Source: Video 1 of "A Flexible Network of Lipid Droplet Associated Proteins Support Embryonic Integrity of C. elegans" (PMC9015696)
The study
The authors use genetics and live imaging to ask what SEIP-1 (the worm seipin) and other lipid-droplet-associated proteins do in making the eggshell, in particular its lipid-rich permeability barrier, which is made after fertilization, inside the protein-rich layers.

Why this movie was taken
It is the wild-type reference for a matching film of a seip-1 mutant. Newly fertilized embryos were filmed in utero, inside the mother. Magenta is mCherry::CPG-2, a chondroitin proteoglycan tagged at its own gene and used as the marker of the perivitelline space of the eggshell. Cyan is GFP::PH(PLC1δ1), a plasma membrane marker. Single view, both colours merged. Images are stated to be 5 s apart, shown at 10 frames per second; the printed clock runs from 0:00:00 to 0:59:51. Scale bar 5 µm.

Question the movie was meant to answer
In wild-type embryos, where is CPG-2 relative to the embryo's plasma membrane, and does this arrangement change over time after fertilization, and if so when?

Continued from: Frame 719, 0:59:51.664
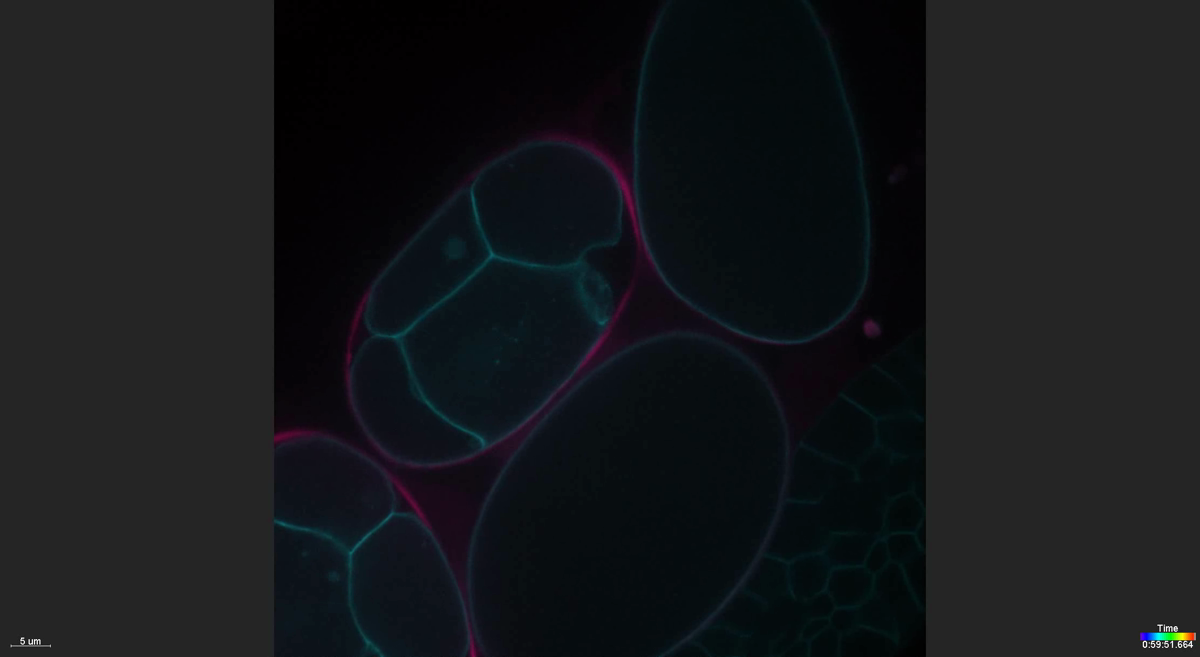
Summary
These embryos enclose themselves in an eggshell while maturing from egg to dividing embryo. CPG-2 leaves cortical granules and joins the extracellular matrix, outside a contractile plasma membrane. The embryo nearest the germline lost about two thirds of its granule puncta in two minutes and nearly all by about four, then ruffled once, briefly, and stayed uncleaved. Over the hour a thin CPG-2 rim built up directly on its membrane. The embryo farthest from the germline contracted its cortex and made a transient pseudocleavage furrow, begun by about 4 minutes, seeming to cross the cell at 10–12 and relaxed by about 13½. It cleaved truly at about 19–22 minutes, with probable AB and P1 divisions at roughly 36–41 minutes and a visible AB daughter dividing near 57. An older neighbour first cleaved at 2–4 minutes, and its AB divided at 18–20. As membranes withdrew or pushed outward, CPG-2 gathered in wedges and crescents or thinned into a coat, probably as displaceable perivitelline matrix. It never visibly filled the closed partitions between daughters. Dark gaps between CPG-2 and the membrane fit the known order, with CPG-2 outside the permeability barrier and a peri-embryonic layer inside it (PMC5603424), but the barrier is unlabelled.

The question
Partly answered. CPG-2 starts in puncta inside the youngest embryo's membrane (0:00); about a third remain at 2:01 and very few by 4:11, fitting release. Its later CPG-2 coincides with the membrane. In older embryos CPG-2 lies outside the membrane, often separated from it by a dark gap. In the farthest embryo, separation becomes evident during one-cell ruffling and pseudocleavage: CPG-2 lies within about 1 µm of the probable anterior membrane at 0:00, a band with darker space inside it by 5:01, a wedge at 6:31, and an arc 3–4 µm away at 16–18 minutes, then a near-continuous coat by 54–60 minutes. Thus separation preceded first cleavage by over ten minutes. A presumed polar body in the older embryo's gap at 17:31 supports a separate inner space, since the second polar body is known to move beneath the barrier (PMC5603424). In the matching seip-1 mutant film CPG-2 mostly hugs the membrane and enters clefts. No wild-type embryo here shows both release and separation. Fertilization is not seen, and CPG-2 in uterine fluid plus shifts of plane limit exact timing.

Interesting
First, the youngest embryo shed its granules yet remained gapless and uncleaved for an hour, with CPG-2 accumulating on its membrane instead of standing off, and the later arrival also stayed undivided for over 40 minutes. They may be unfertilized, arrested before the barrier forms, or stressed by mounting or light. The lack of division is clear; the cause is not. Sperm DNA and spindle markers, a barrier dye, and recovery of the mother after gentler imaging would distinguish these.

Second, uterine CPG-2 falls by about half in the first nine minutes and then stays low, while eggshell CPG-2 remains bright. There may be a soluble pool that clears or is used up; bleaching or a focus shift is also possible. FRAP, sparse illumination and tracking of uterine fluid with an independent tracer would test this.

Third, PH-outlined spheres moved inward beside new AB partitions in both cleaving embryos, and one later lay inside an older AB daughter (31:31). This suggests polar-body engulfment, which AB blastomeres normally perform around the four-cell stage (PMC11581207); I am moderately confident. Histone labelling, z-stacks and a *ced-1* mutant would check it.

